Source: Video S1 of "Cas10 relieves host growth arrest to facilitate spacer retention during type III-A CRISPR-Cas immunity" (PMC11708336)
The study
The authors give Staphylococcus aureus a plasmid (pCRISPR) carrying the Staphylococcus epidermidis type III-A CRISPR-Cas system, programmed with spacers matching different parts of a phage genome, and test how cells respond to infection.

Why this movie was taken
It is one of a set comparing different spacers. S. aureus RN4220 cells carry pCRISPR with the unmutated system and spacer spc15, which targets the phage gene gp15, transcribed early in infection. The phage, ΦNM4γ4gfp, carries a gfp gene, so green reports phage gene expression inside a cell. Single panel: phase contrast (grey) with GFP (green), x100, in a microfluidic chamber at 37°C. Cells first get medium for 2 h, then phage for 20 min, then medium again. Phase images every 2 min, GFP every 10 min. Printed labels run from "0 min pre-infection" to "600 min post-infection". Scale bar 10 µm.

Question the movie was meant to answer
How do cells carrying this spacer behave after the phage is added, and do they show green fluorescence?

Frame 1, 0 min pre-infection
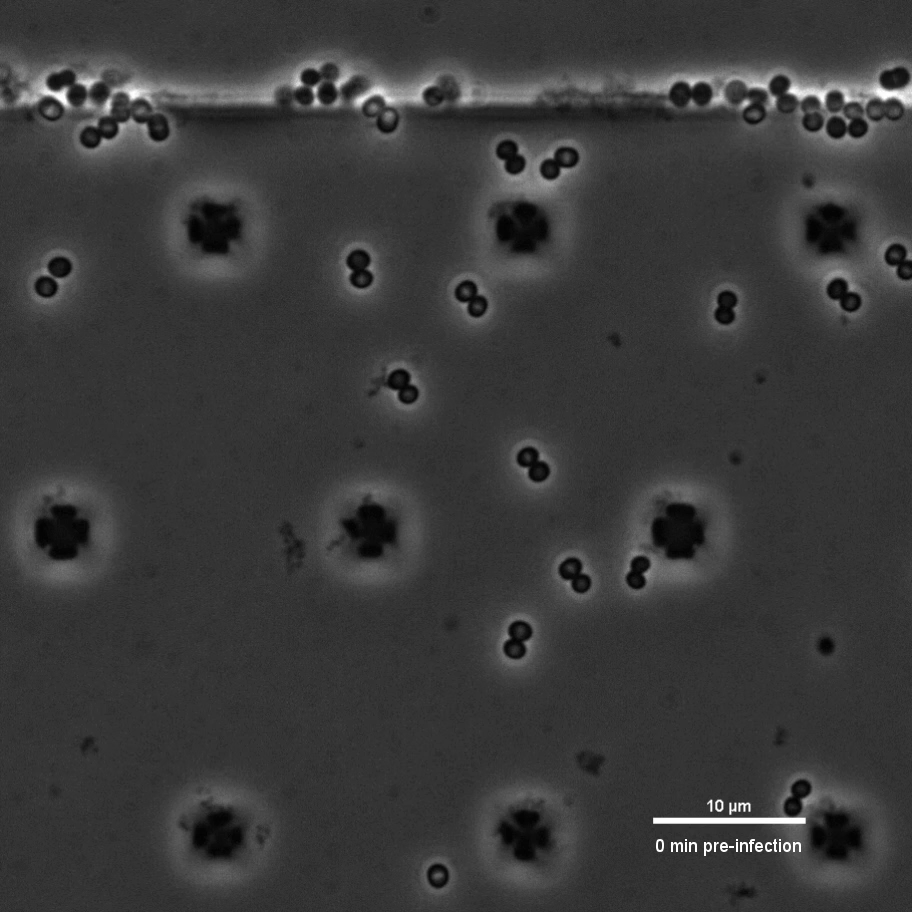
These Staphylococcus aureus cells have not yet met phage, and they sit in the chamber as sparse, intact cocci. Most are joined in pairs, as expected when daughters stay attached after septation, and their dark, smooth bodies indicate a retained, dense cytoplasm. Some cells along the chamber wall look paler, but the wall's optics and focus make that a poor guide to their health. The cross-shaped objects are chamber supports. No GFP is visible, consistent with the absence of phage, since only the phage carries gfp. One frame cannot show growth; division during the medium-only period will test that.

Each cell should carry pCRISPR, whose Cas10-Csm complex holds a guide RNA made from spc15. From other work, type III-A complexes recognise RNA rather than DNA, so immunity begins only once the phage transcribes its target. Binding then switches on Cas10, which cuts DNA and makes cyclic oligoadenylates that activate Csm6, an RNase that degrades host as well as phage transcripts. Because gp15 is transcribed early, detection could come before much phage replication. The experiment asks whether infected cells then keep dividing, stall or lyse, and whether phage gene expression ever reaches visible GFP.

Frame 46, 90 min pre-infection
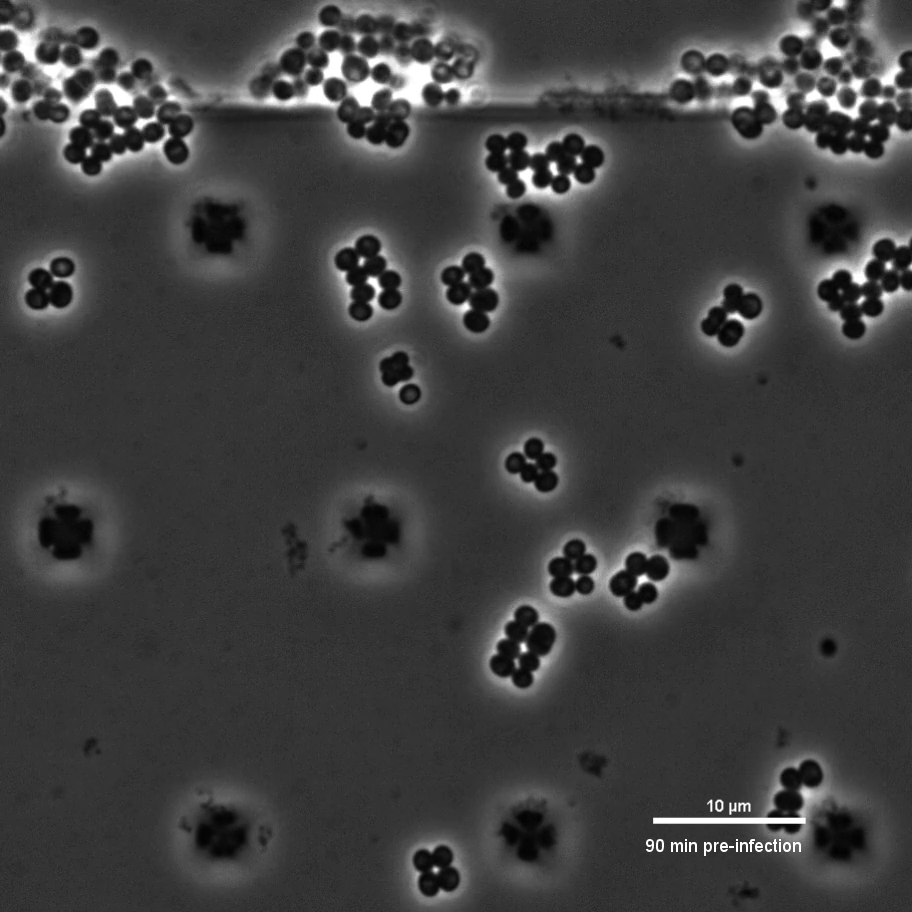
The cells have left lag and are dividing, so the CRISPR-carrying population is healthy before phage arrives. Over 90 minutes most pairs have become compact clusters of about six to ten, and the lone cell has become four, roughly one to two doublings with the lag included. Daughters stay attached, and successive divisions in different planes build square and grape-like packets rather than chains. The groups at the chamber wall have expanded too, which shows that many of those paler-looking cells were viable.

The timing varies even between sisters. In two pairs, one cell gave rise to about four descendants while its partner stayed single with a pale centre; those partners are probably dormant or slow to resume growth, though damage is possible.

This growth fits a Cas10-Csm complex that stays inactive without target RNA, but without a plasmid-free comparison a small cost cannot be excluded. No GFP appears, as expected before phage. Any later arrest can now be judged against active division.

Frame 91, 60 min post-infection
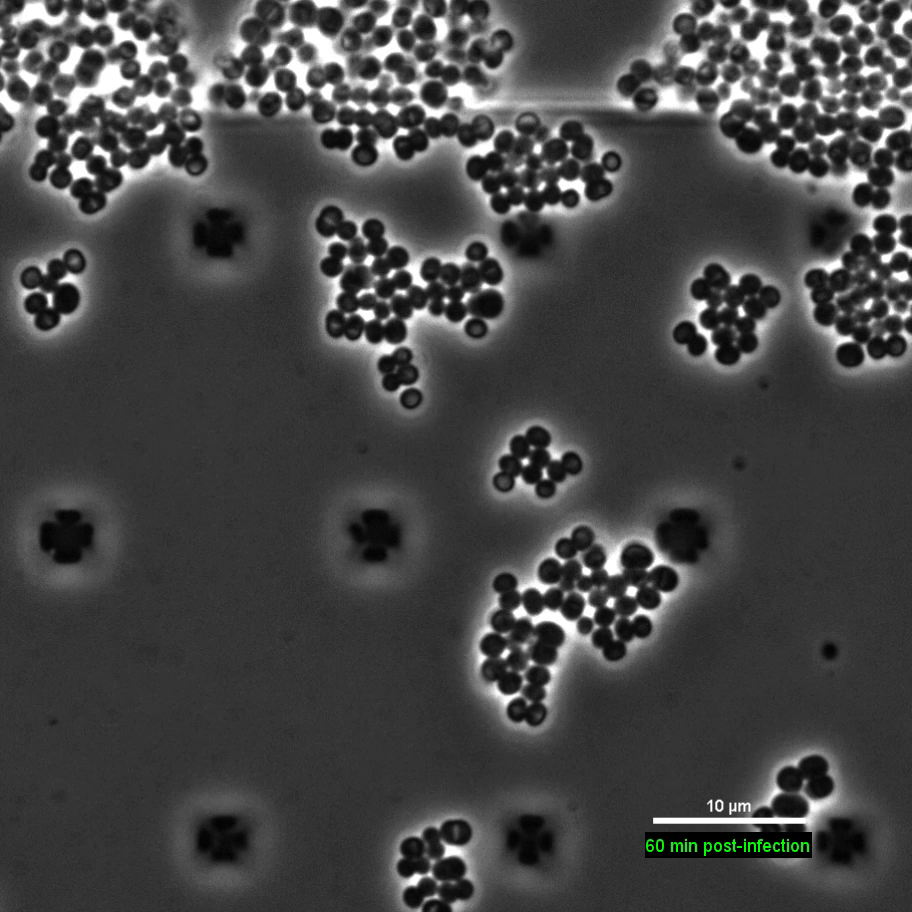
The cells kept dividing until phage arrived and for roughly the first 10 to 20 minutes afterwards, then nearly stopped. In the open chamber they had been doubling about every 45 minutes, but their number then holds near 100 from about 20 to 60 minutes. One isolated packet grew from about six cells to about eighteen, most of it before 30 minutes. Packets with free space around them stall too, so crowding is not the cause. The pale single cell beside its small packet still has not divided.

The cells mostly stay intact, with no visible GFP or clear lysis, although some show paler centres and a few remain large or partly divided. This fits Cas10-Csm detecting early gp15 RNA, with Csm6 then degrading transcripts and halting growth, but neither activity is seen directly. In the companion movie of cells with inactive Csm6 and the same spacer, growth also falters but resumes by about 40 to 50 minutes, so Csm6 probably prolongs this pause rather than causing all of it. In the companion movie with spacer spc47, most cells shine with GFP by 60 minutes, so phage can reach most cells in such a chamber; the near-simultaneous arrest here suggests the same. One hour may be too early to exclude later lysis or GFP.

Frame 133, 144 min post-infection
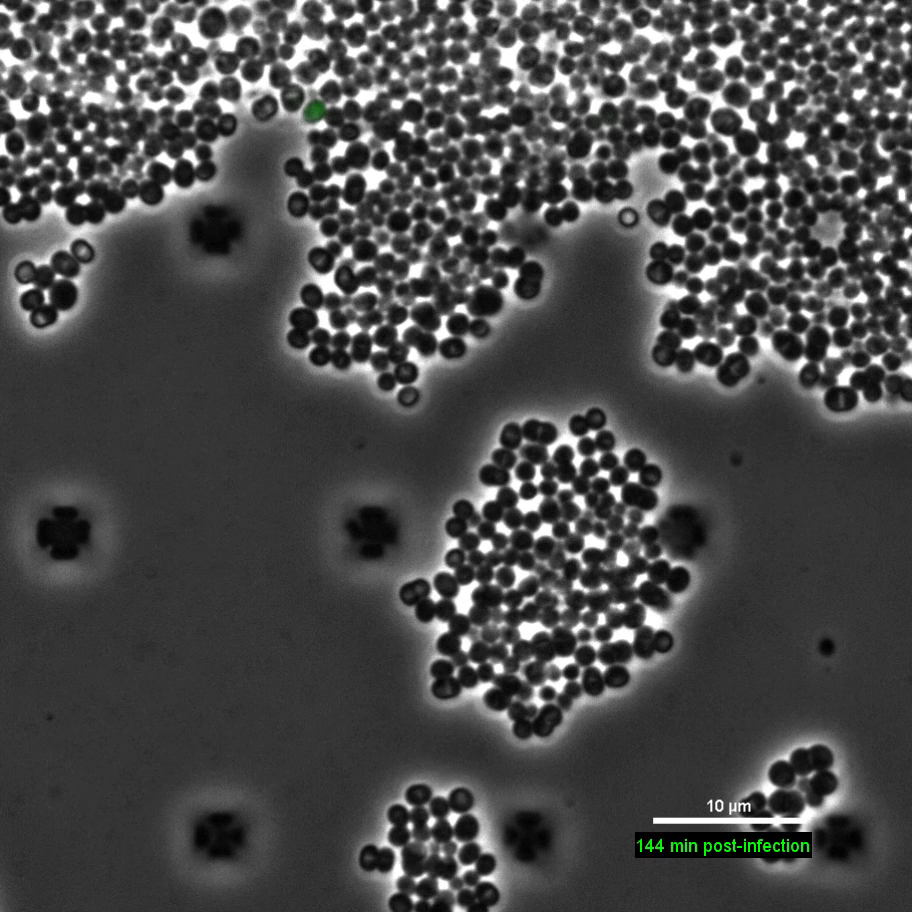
Most cells have come out of the arrest and are dividing again, so the stall was a reversible pause. Cell number begins to rise at about 70 to 80 minutes, first in the central group, and growth then quickens. The central group more than doubles by 144 minutes, absorbing its small neighbour, and the wall colonies spread and fuse. Regrowth starts in many separate packets that had stalled, which argues against a few uninfected survivors overgrowing the rest.

Probably Cas10-Csm cleared phage DNA and its transcripts, so cyclic oligoadenylate production fell, Csm6 quietened and cells rebuilt their RNA. Other work proposes that Csm6 holds growth back until foreign nucleic acids are cleared (PMC9762709). Two companion movies with the same spacer fit this: cells with inactive Csm6 resumed growth earlier, while most packets whose Cas10 lacks its DNA-cutting (HD) activity are still stalled at this time. The movie itself shows none of these steps. Recovery is uneven: one small, paler packet still holds about seven or eight cells.

A single cell by the wall has been faintly GFP-positive since about 100 minutes and clearly so from 110, so phage genes are expressed there, perhaps through weak or lost immunity. It remains intact and its neighbours stay essentially dark. One edge cell now looks emptied, probably dead, but there is no widespread lysis.

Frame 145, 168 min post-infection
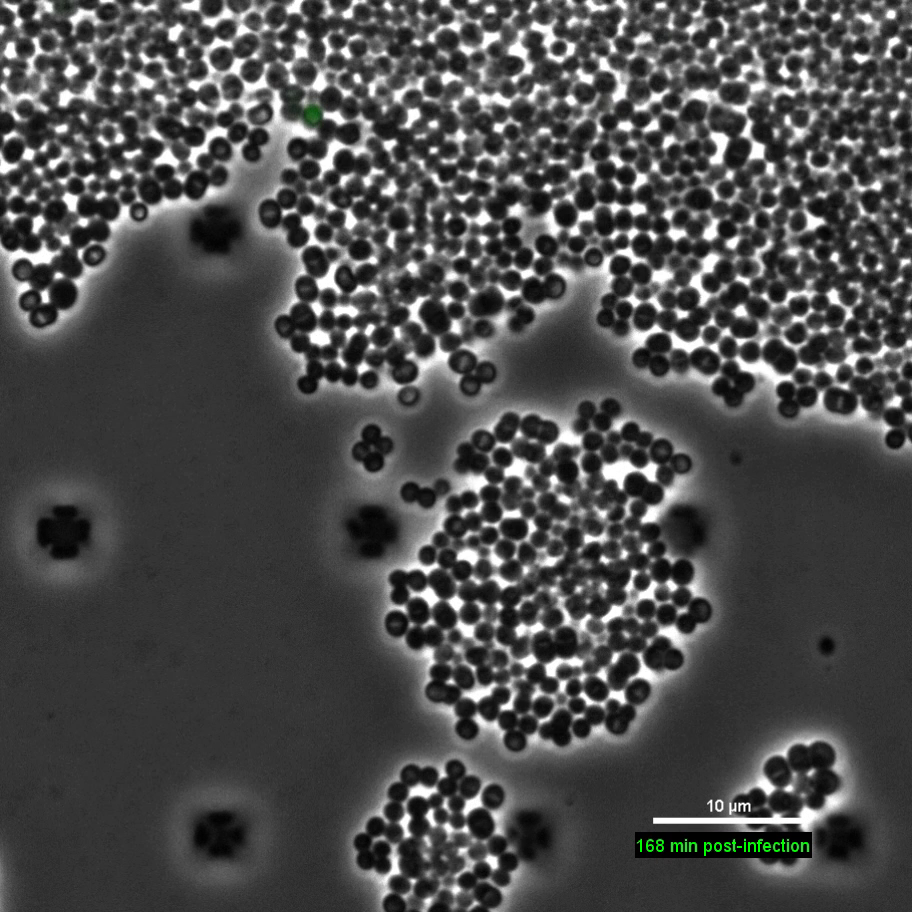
The recovered cells keep dividing, so immunity is holding: the central packet enlarges steadily by roughly a third, the packet below it also grows, and the wall colonies press into the gaps between them. A free pair that appears near the central packet, probably carried in or shed from a colony, becomes a cluster of about four within 20 minutes.

Recovery is still not universal. The pale packet near the wall keeps almost the same cells while the expanding colony reaches it. The small packet beside a support grows slowly: it adds a few small cells, but its large members stay undivided, one with a visible septum. These large cells may carry a heavier phage load, prolonged Csm6 activity or irreparable damage, but the movie cannot separate these.

The GFP-positive cell neither divides nor visibly lyses, and no clear spread of signal surrounds it. Because GFP is stable, its glow could record an earlier burst of phage expression rather than ongoing replication. The emptied cell is simply pushed along by its dividing neighbours, consistent with death.

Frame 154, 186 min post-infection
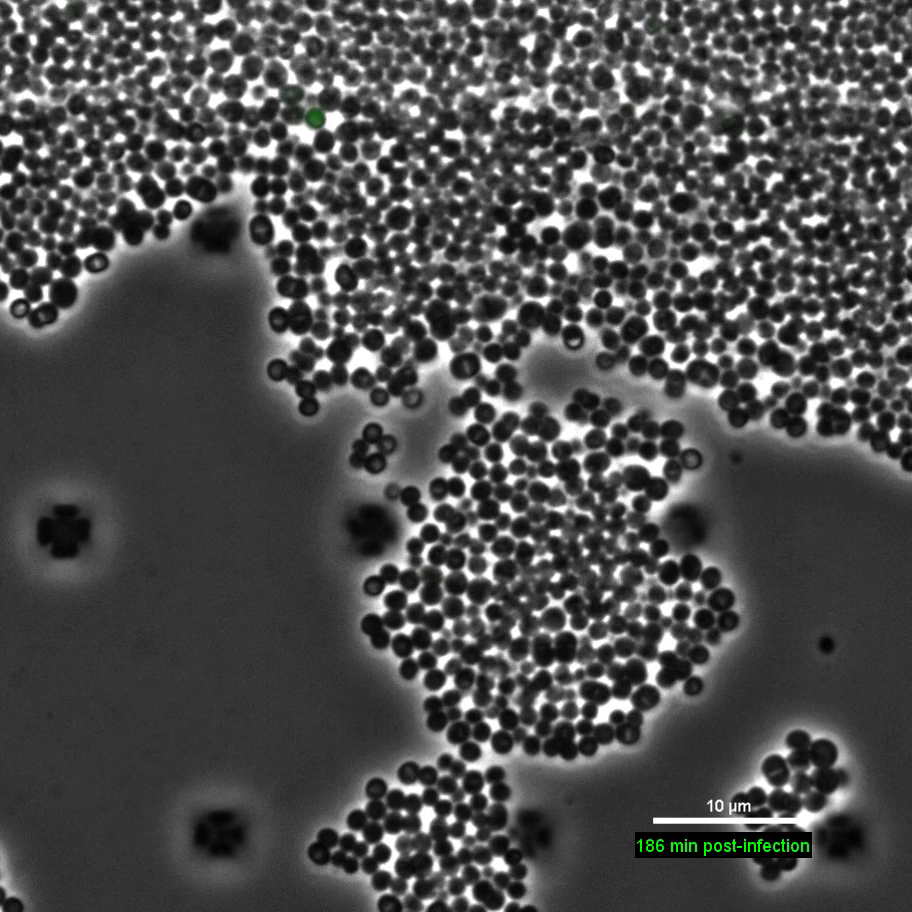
Most cells keep growing and dividing three hours after infection, so recovery has become sustained population growth. The central packet's area rises by roughly a fifth in 18 minutes, close to its previous pace. It meets the packet below and, by the end, cells bridge it to the wall colony, whose lobes are also closing their gaps.

Cells still differ within these growing groups: a large cell and its partly divided neighbours at the wall colony's tip scarcely change. The packet by the support gains a few small cells, but its largest members stay undivided and one still shows a septum. Probably these large cells remain damaged or keep Csm6 active longer, though neither is visible. The free group of four has gained perhaps one or two cells.

The GFP-positive cell stays single and intact. A neighbour carries a barely detectable signal at both times, and traces of GFP are also present in a few scattered cells, including one in the central packet. This suggests weak phage expression in rare, separate cells rather than spread from the bright one. One cell in the narrowing gap looks newly bright-centred, perhaps losing cytoplasm; that suggests isolated death at most, with no spreading lysis.

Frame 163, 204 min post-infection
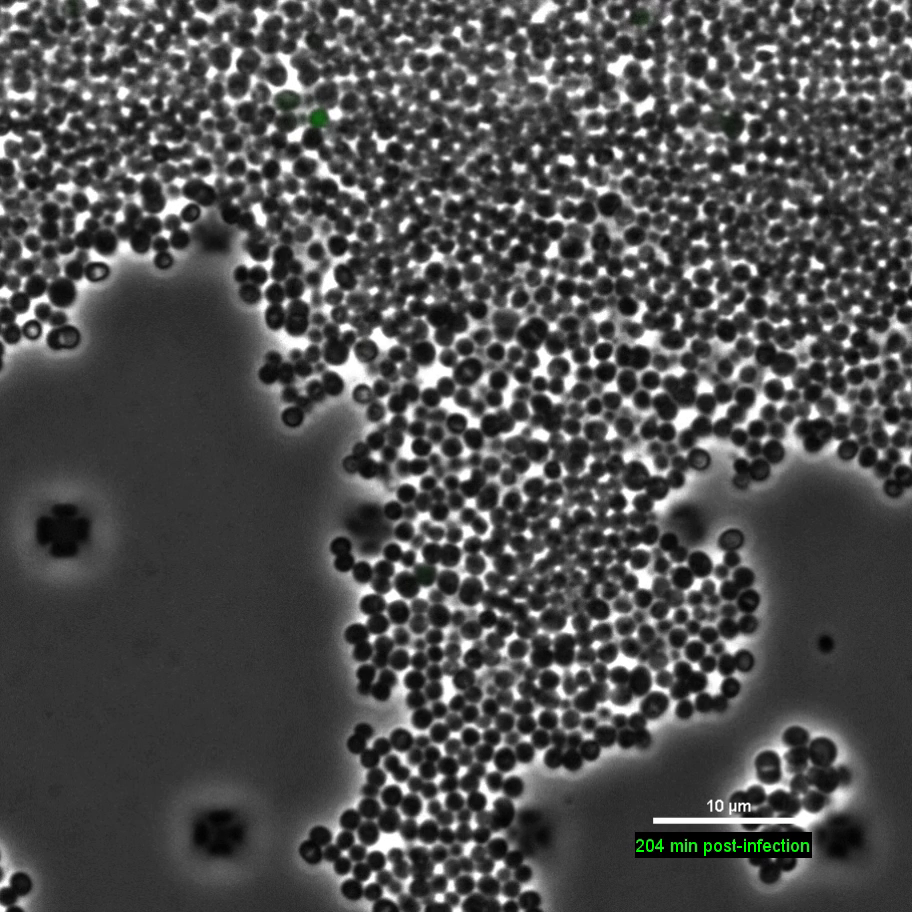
The recovered cells keep dividing fast enough to merge separate colonies into one mass, so immunity still supports growth more than three hours after infection. The central packet and wall colony close most of the gap between them by about 200 minutes, engulfing the small free group, while the narrow contact with the packet below becomes a broad bridge. The packet of large cells by the support stays nearly unchanged, and one member still carries an unresolved septum, consistent with lasting damage or prolonged arrest.

A large cell at the central packet's edge stays dark until about 200 minutes, then turns pale by 204, so it probably lost its cytoplasm abruptly. Late phage lysis or damage from the immune response could explain this, but its neighbours remain intact.

The original GFP-positive cell remains single. Its faint neighbour persists, and the signal in a few scattered cells, though still weak, is rising: in the one in the central packet it more than doubles in 18 minutes. GFP accumulates in place there, so low phage expression is likely, but it does not form a spreading focus.

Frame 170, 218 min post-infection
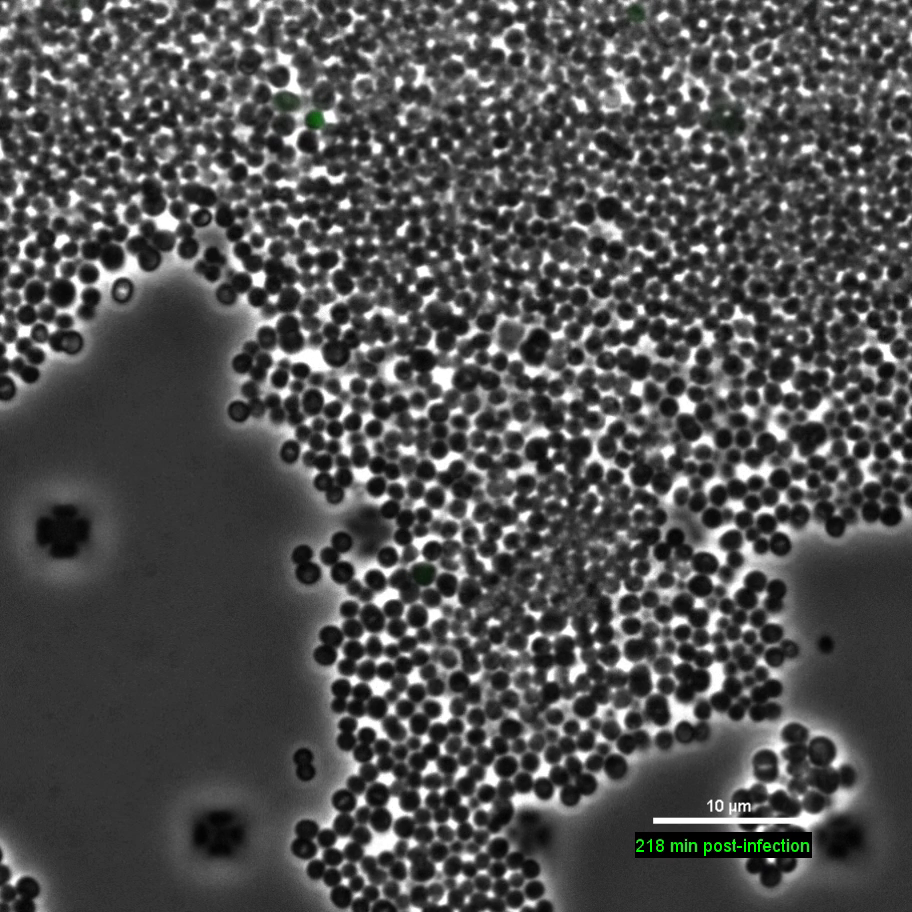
The recovered cells keep dividing and now fill the remaining clefts, with no sign of a second arrest. The wall colony advances about 4 µm in 14 minutes, closing the notch beside the central group, whose free edges also move outward. In this group's middle, from about 212 minutes, cells look smaller, fainter and overlapping. They are probably being squeezed out of a single layer as internal divisions outpace outward movement, because cells at the edge keep normal size and contrast; the fine texture is therefore not good evidence of lysis. A pair appears free beside the mass at 216 minutes, probably shed or carried in.

The cell that turned pale persists as a ghost without visible lysis spreading to neighbours, while the packet of large cells by the support adds almost none during this interval.

The original GFP-positive cell remains single. The same few weakly positive cells keep brightening, by roughly 40% in 14 minutes in the central group's cell, so they are genuinely accumulating GFP rather than flickering in noise. Their neighbours do not light up. Phage expression thus remains confined to rare cells, consistent with continuing immunity or too little remaining phage.

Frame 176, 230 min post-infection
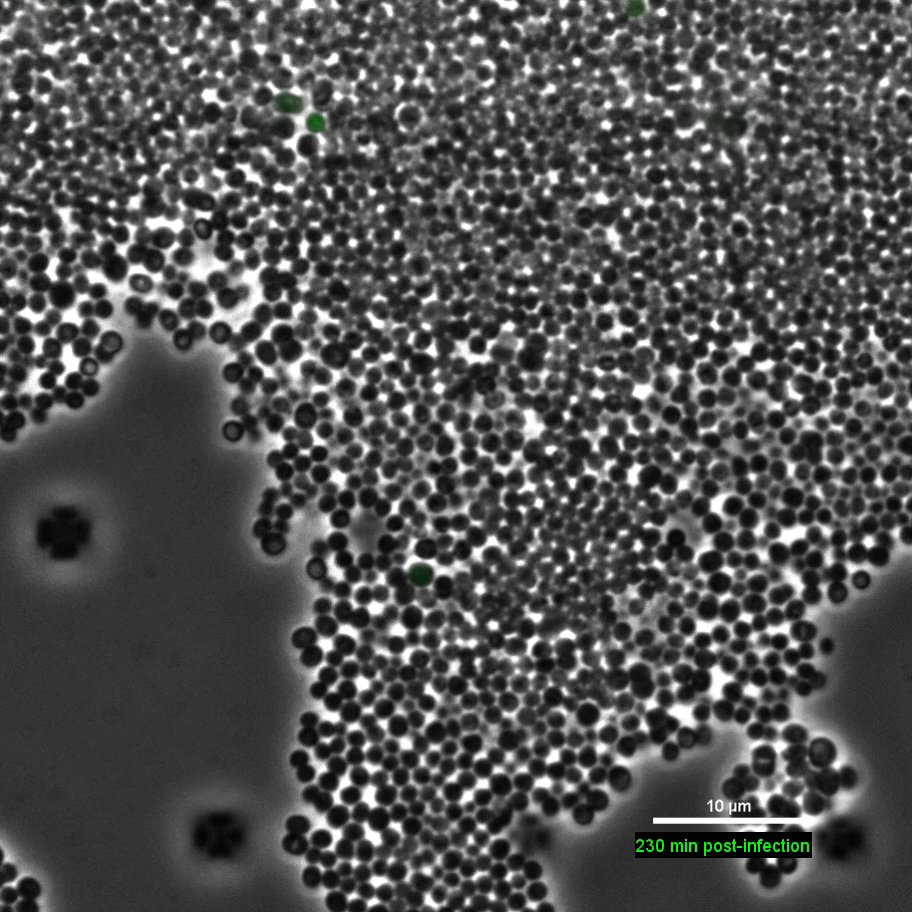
Immunity still supports growth almost four hours after infection: recovered cells keep dividing, and their combined pressure pushes the colony front outward. The notch by the wall fills about 4 to 5 µm in 12 minutes, while the central group's free edge reaches the free pair seen earlier. Another pair detaches from the edge by 220 minutes and is overtaken by the wall colony by about 224, which makes shedding a likely source of such pairs.

The crowded middle of the central group now shows more distinct cells, so the earlier fine texture was probably overcrowding that eases as the edge moves, rather than lysis. The expanding mass reaches the packet by the support, where small cells slowly increase while the septated member and the largest cell stay undivided.

The weakly GFP-positive cells, one in the central group, one beside the original and one at the edge of the view, brighten again, so low phage expression in them is more convincing than before. All remain intact and their neighbours stay dark, so I see no productive spread. A pale patch appears in the central group from about 220 minutes, possibly an isolated death.

